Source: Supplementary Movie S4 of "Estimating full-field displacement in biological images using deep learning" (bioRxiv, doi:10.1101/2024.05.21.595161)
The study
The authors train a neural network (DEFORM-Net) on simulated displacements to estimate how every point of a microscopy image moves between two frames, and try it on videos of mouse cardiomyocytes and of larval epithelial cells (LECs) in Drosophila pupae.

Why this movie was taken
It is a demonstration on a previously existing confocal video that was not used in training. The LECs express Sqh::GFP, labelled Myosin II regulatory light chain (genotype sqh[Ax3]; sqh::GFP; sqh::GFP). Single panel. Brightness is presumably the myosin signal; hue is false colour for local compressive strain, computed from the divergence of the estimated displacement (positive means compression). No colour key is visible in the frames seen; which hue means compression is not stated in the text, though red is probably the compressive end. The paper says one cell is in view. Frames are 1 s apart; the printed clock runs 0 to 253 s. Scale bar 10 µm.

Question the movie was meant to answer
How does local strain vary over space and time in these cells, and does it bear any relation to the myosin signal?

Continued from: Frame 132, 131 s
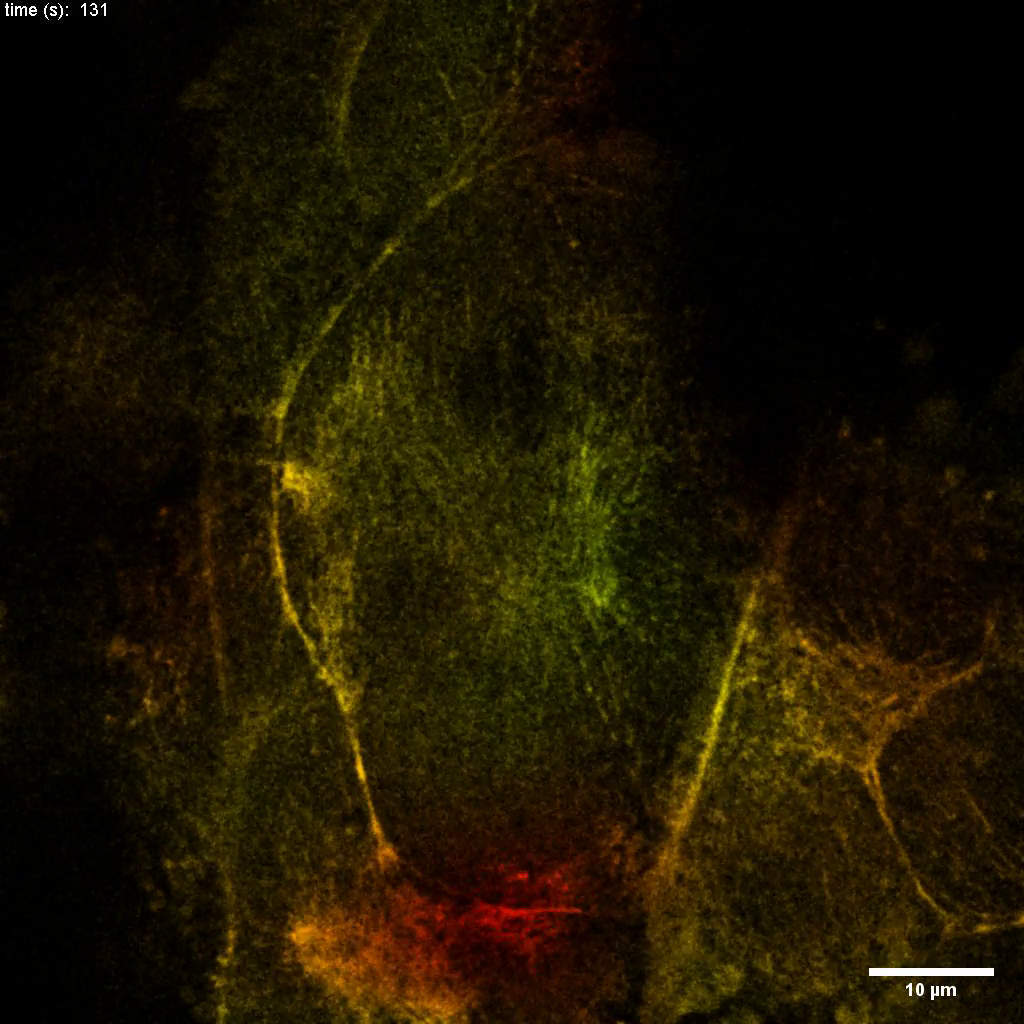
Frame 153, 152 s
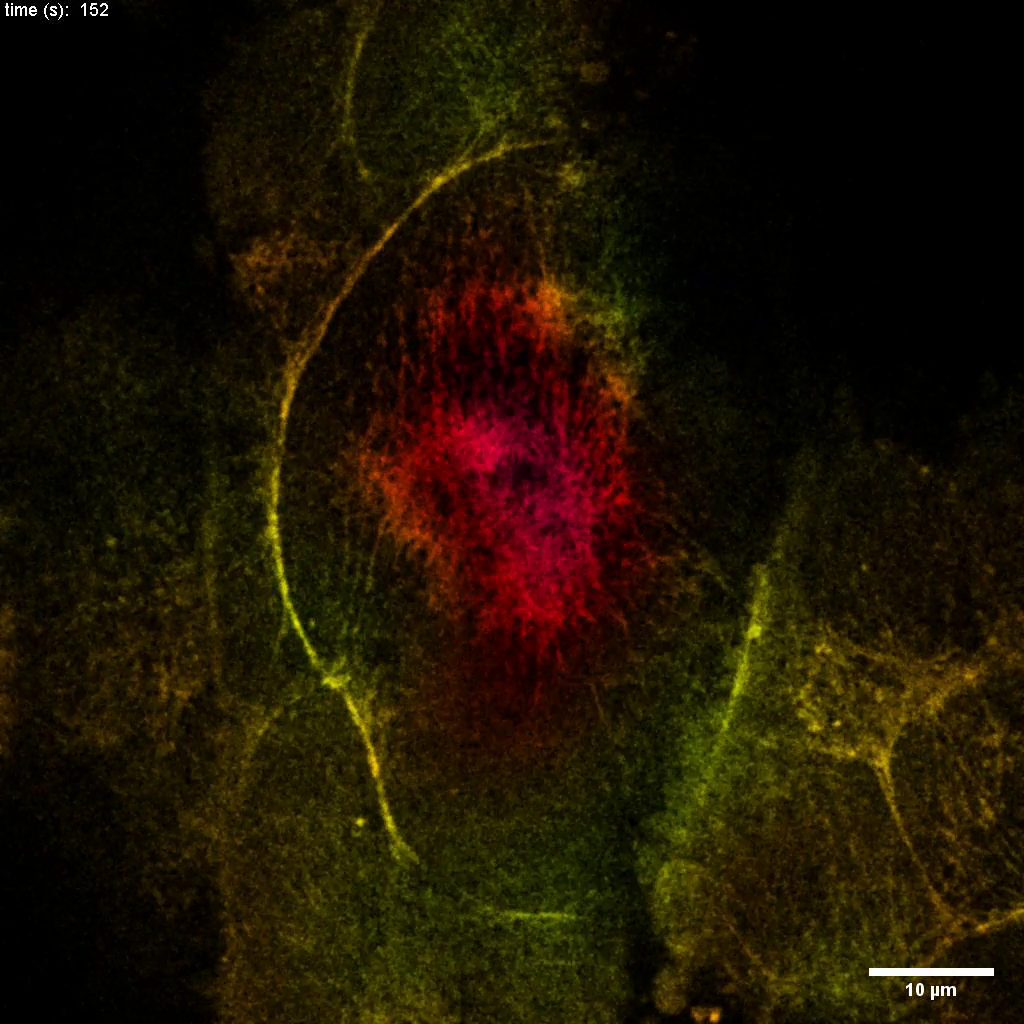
The central cell has fired another strong medial pulse, about 50 s after the third began, and again it starts at the upper corner. A faint Sqh::GFP patch there is compressing by 138-142 s; a second focus condenses in the cell middle, about 16 µm away. There myosin starts to rise by 139 s, while strain is still near neutral, and compression follows at 143-145 s, so at this site some assembly came before shortening. Weak compression had flickered at 136-138 s about 10 µm lower in the cell, but no focus formed there. Two sites were probably primed, rather than one spreading by flow. The middle reaches the strongest compression so far at 148-149 s, spanning the focus and dimmer cortex beside it, then eases slightly as myosin builds into a fringed mass about 30 µm long.

The starting corner is already moving toward stretch by 152 s. The side border barely moves, while cortex toward the paired cables and lower end probably stretches, so compliant cortex may be absorbing much of the pull.

The lower neighbour's pulse peaked near 134 s; the shared border passed into stretch by 142 s. The upper neighbour completed a compact pulse in under 20 s, drawing the upper border about 2 µm toward itself by 144 s before it began to return.

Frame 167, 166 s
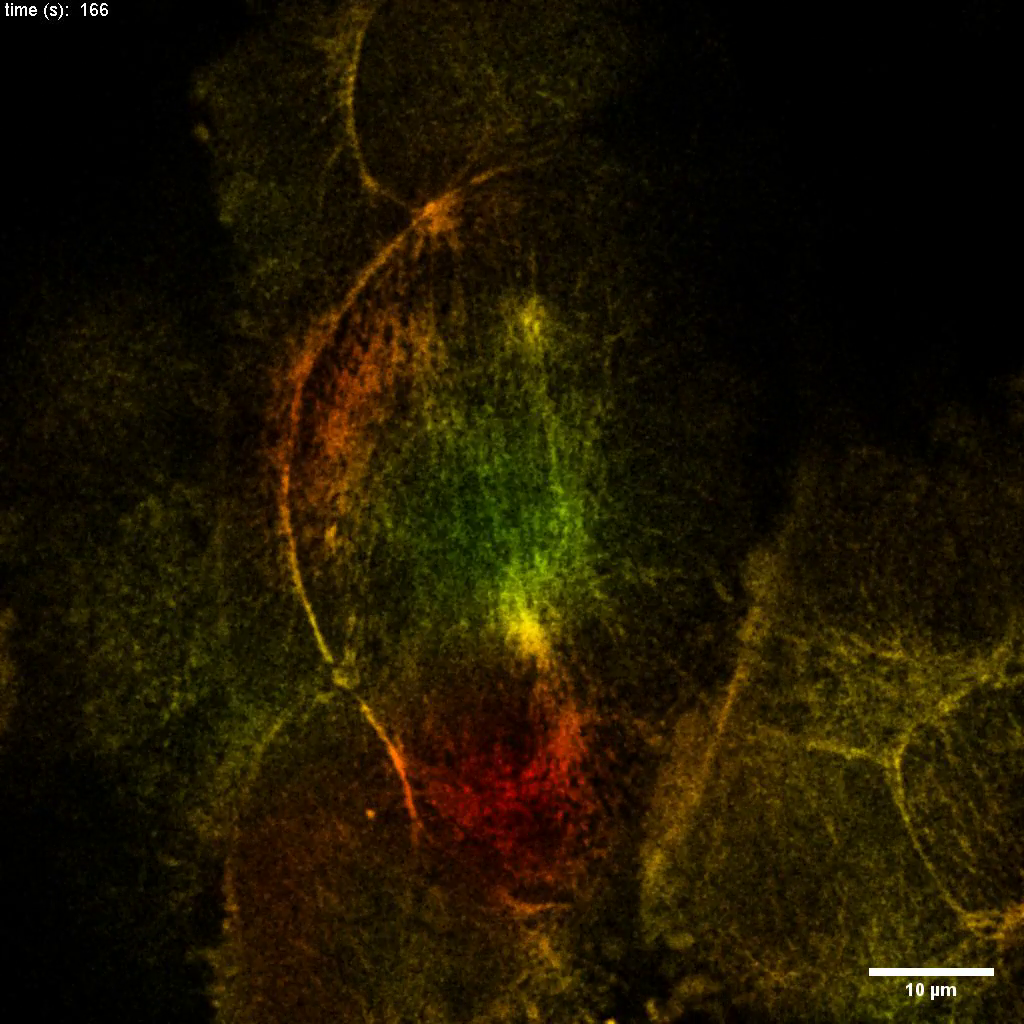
The central cell's pulse is dissolving from inside while contraction moves to its margins. Sqh::GFP first thins in a hole about 7 µm wide by 157 s, leaving a ring. The hole probably marks local motor loss or network tearing, because the ring's inner cortex drifts toward stretch before the rest of the mass. By 164 s the whole middle is probably stretching, though a strand still links the upper focus to a bright, compact lower focus.

Probable compression now flanks the side border, where myosin is patchy, and is strongest in dim lower cortex (164-166 s). A small patch just across the lower border was compressing by 157 s, so activation could have occurred on both sides of that junction, or tension could have passed between the cells.

The upper border is drawn inward about 2 µm and the side border about 1 µm, mostly as central compression fades. Junctions thus do yield, but late, which qualifies my suggestion that compliant cortex absorbs the pull. The upper border began returning at about 144 s, just as the upper neighbour's pulse ended, so release by that neighbour probably adds to this cell's pull. The paired cables blur and lose their stretch, consistent with slackening.

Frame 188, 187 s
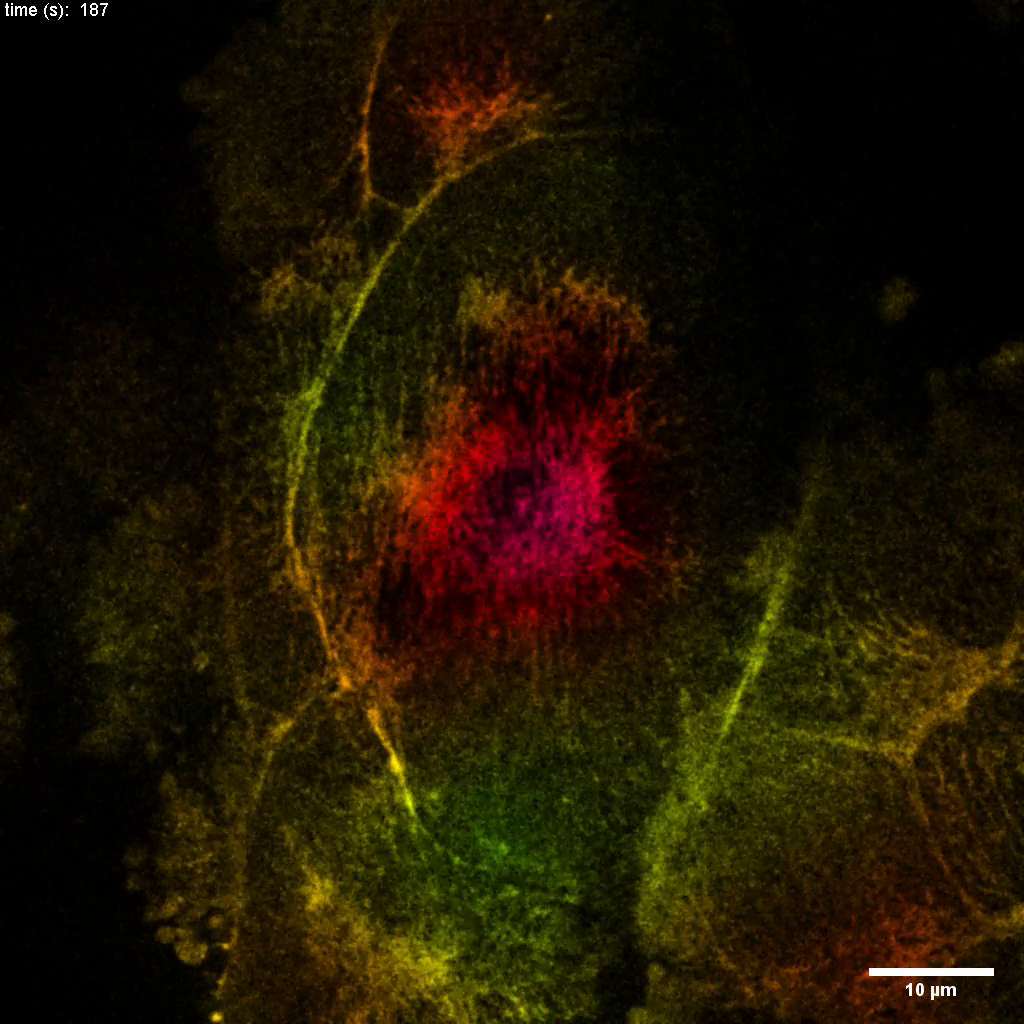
The central cell has fired its next strong medial pulse, about 40 s after the last, but this time it does not start at the upper corner. Two Sqh::GFP sites condense by 180 s, one beside the fading side-border patch and one roughly 13 µm across the mid-cell, and probable compression joins them by 184 s. At 187 s compression rivals or exceeds the 148 s peak and extends over dimmer cortex between the brightest patches. Pulse initiation therefore seems movable, perhaps favouring cortex recovering from the previous pulse; the middle was dim and stretching until about 176 s.

Meanwhile the lower compression crossed the lower border, moving about 12 µm into the lower neighbour by 176 s. Cortical flow cannot cross that junction, which favours tension transfer or coordinated activation. The lower neighbour's myosin remains bright as its compression ends by 187 s.

The central cell's lower cortex and part of the side border now probably stretch. The upper border moves outward about 2 µm, probably pulled by the upper neighbour's own pulse.

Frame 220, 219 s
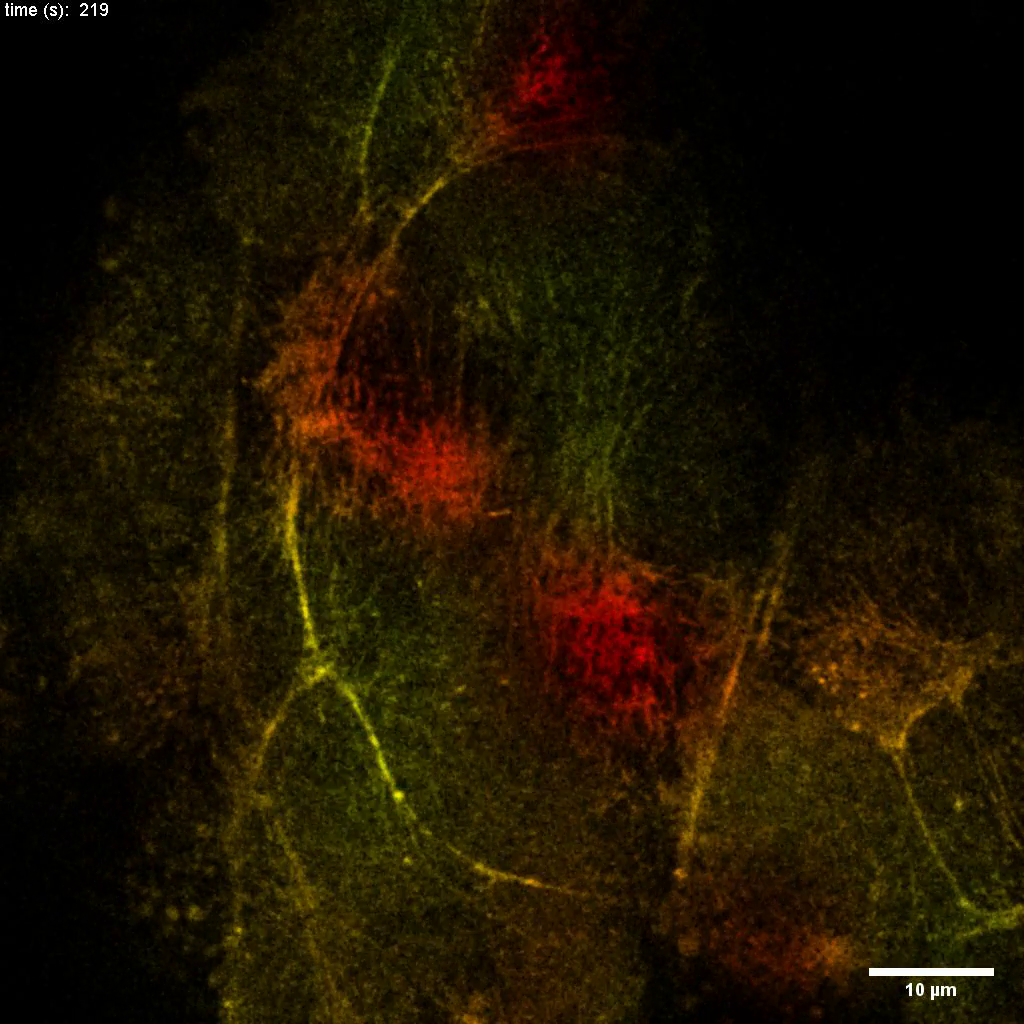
The central cell has finished the pulse with the most myosin so far and begun another, now in cortex on either side of the spent middle. Medial Sqh::GFP went on rising until about 194 s although probable compression had peaked at 185-190 s and was collapsing, so contraction again led abundance by several seconds. The myosin mass narrowed by about a third between 187 and 203 s, partly by inward pulling and probably partly by loss at its edges. Probable compression was already nearly gone from its lower middle by 198 s, lasting longer only in the upper part. The middle then stretched, and its last bright focus dispersed by 214 s.

New Sqh::GFP assembles inside the side border by 208 s and near the paired cables by 212-214 s; by 219 s both sites, about 20 µm apart, are compressing. This supports movable initiation, perhaps because recently contracted cortex is temporarily refractory. Myosin on both sides of the side border suggests coordinated activation across that junction. The paired cables separate again as strands reach them, consistent with a local pull.

The lower neighbour's mesh disperses after stretching, and the shared border remains as a thin cable. The upper neighbour fires again, about 8 µm from its previous focus.

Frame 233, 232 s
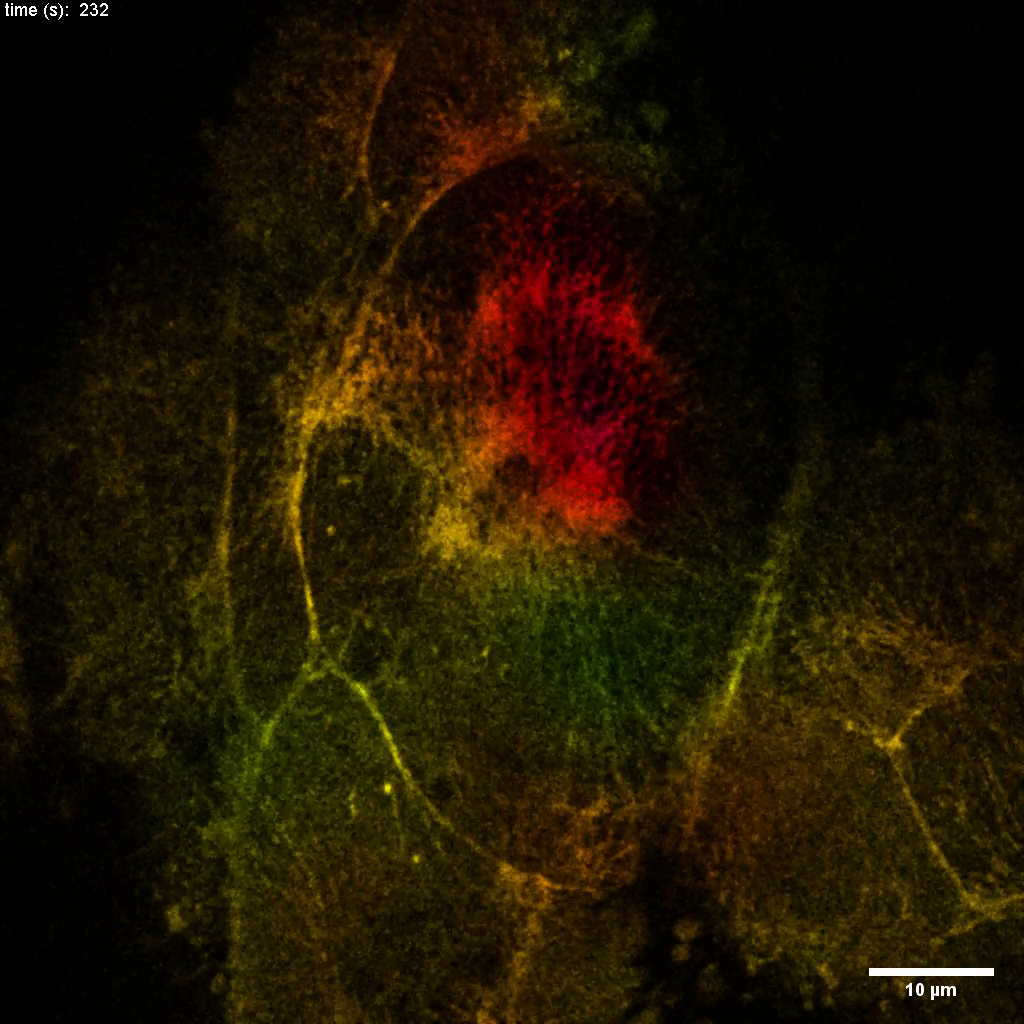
The central cell's two assembly sites have merged into one pulse that now travels up and away from the curved side border, the reverse of the second and third pulses. Probable compression bridges the dim cortex between the sites by 221 s, before much Sqh::GFP gathers there, and the foci fuse by 226 s. The contracting zone then shifts roughly 9 µm into the upper cell in 6 s. The cortex itself moves at only about 0.3-0.4 µm/s, several times slower, so assembly ahead and loss behind carry the zone rather than bulk flow.

This wave re-enters cortex that was stretching after the previous pulse, so any refractory state probably lasts no more than about 30 s. A small gap inside the mass is still compressing at 226 s, so it may be a remnant of fusion rather than a tear.

Behind the front, cortex toward the paired cables stretches from 226 s while myosin strands persist; a trailing mid-cell focus stays bright although its compression has ended. A weaker contraction meanwhile reaches the lower border by 226 s, where a myosin mesh gathers by 230 s.

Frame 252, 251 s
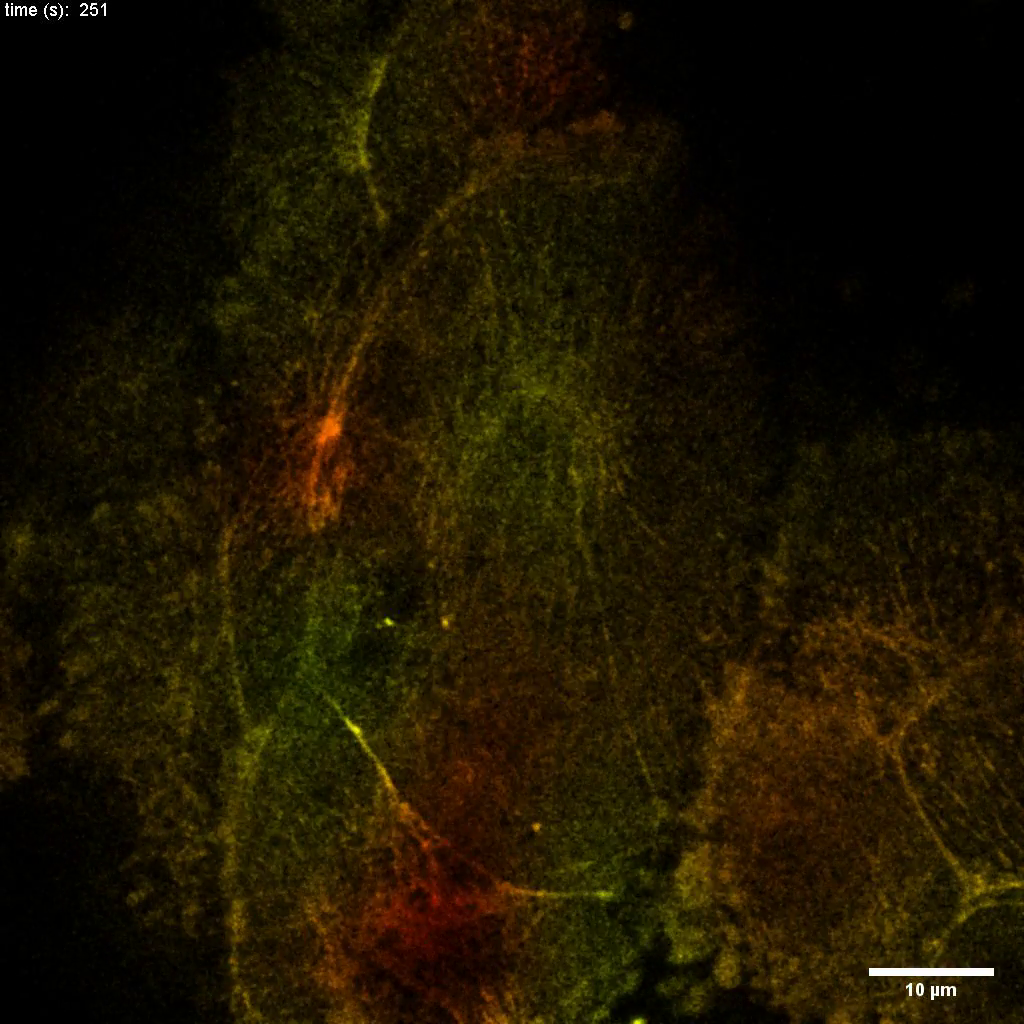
The central cell's pulse collapses in the upper cortex and dissolves. Probable compression holds through 238 s while the Sqh::GFP mass narrows. By 245 s it has eased to near-neutral around a compact focus about 4 µm wide, with filaments radiating from it. The focus has dispersed by 251 s, so shortening again ends before myosin is lost. Inward pulling and edge disassembly probably both shrink it.

The trailing mid-cell focus turns to strong probable stretch at 235 s and is nearly gone by 238 s. Stretch then spreads through the lower cortex, perhaps pulled from both sides, because the lower neighbour begins compressing beside the shared border at 235 s and gathers a bright focus against it. That border is drawn about 1.5-2 µm into the neighbour by 251 s, and weaker compression then reaches back into this cell.

The side border's myosin redistributes. Between 232 and 245 s the cable loses about two thirds of its Sqh::GFP along the stretch below a bright knot, while the lower border's cable stays sharp, so this is probably local disassembly rather than a focus change. From 245 s, probable compression centres on the knot, spanning both flanks, and the border shifts inward about 2 µm. Compression arrives when the knot's patch is dimmest, and its myosin recovers by about a quarter by 251 s. This is probably local cable contraction or residual medial pulling, with shortening again leading myosin gain.

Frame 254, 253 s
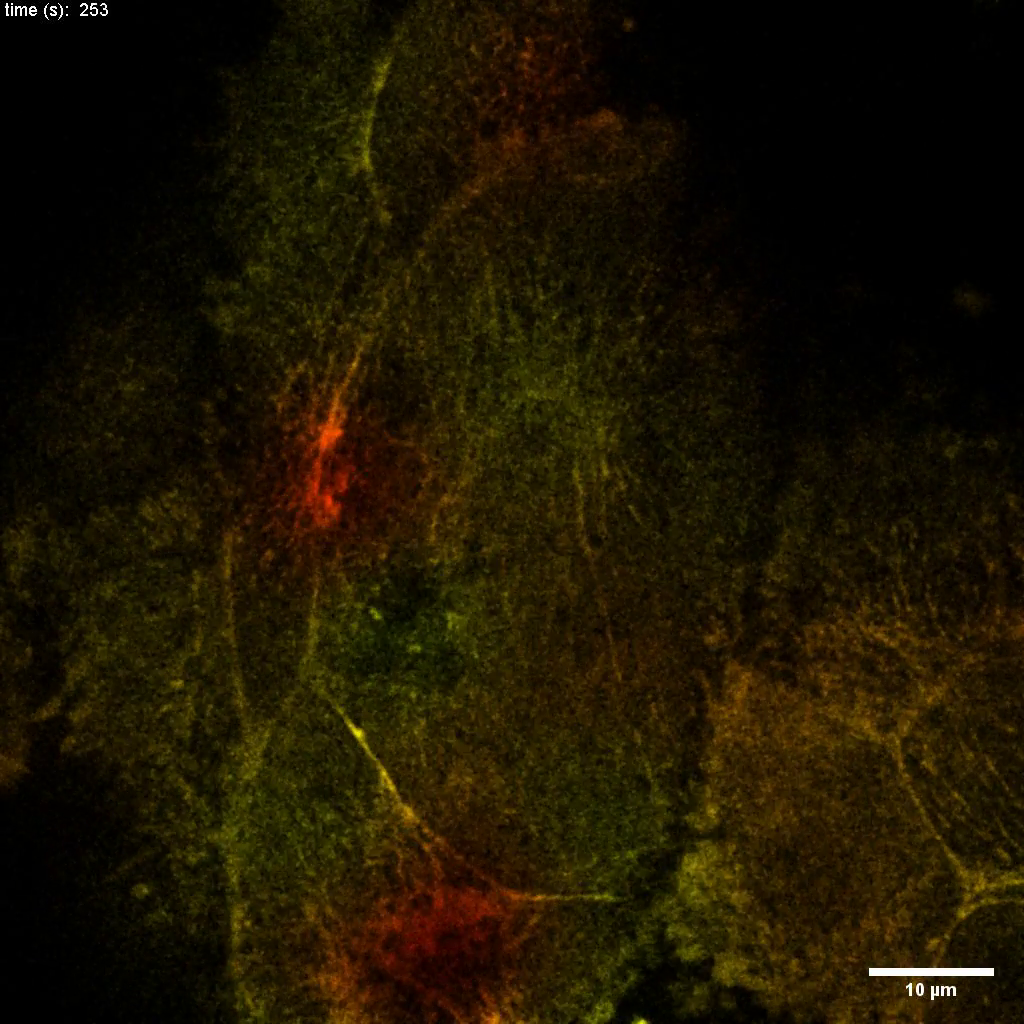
Contraction strengthens at the central cell's side border as the movie ends. The myosin knot there, about 9 µm long, passes into stronger probable compression over 2 s with no clear gain in Sqh::GFP, so contraction rate is probably changing faster than motor abundance. Compression leans toward the neighbour at 252 s and into the central cell at 253 s, so these frames cannot say whether the cable or either cell's medial network drives it.

The lower neighbour keeps contracting, and myosin strands fan from the indented shared border into its dim compressing cortex, consistent with pulling. The weaker compression on this cell's side fades by 253 s, suggesting a passive or brief response. The upper cortex, its focus gone, retains faint parallel filaments, much as at the start.

Overall, the movie supports local, recurring pulses in which strain and myosin are related but offset: probable compression often precedes peak myosin and ends before myosin is lost.

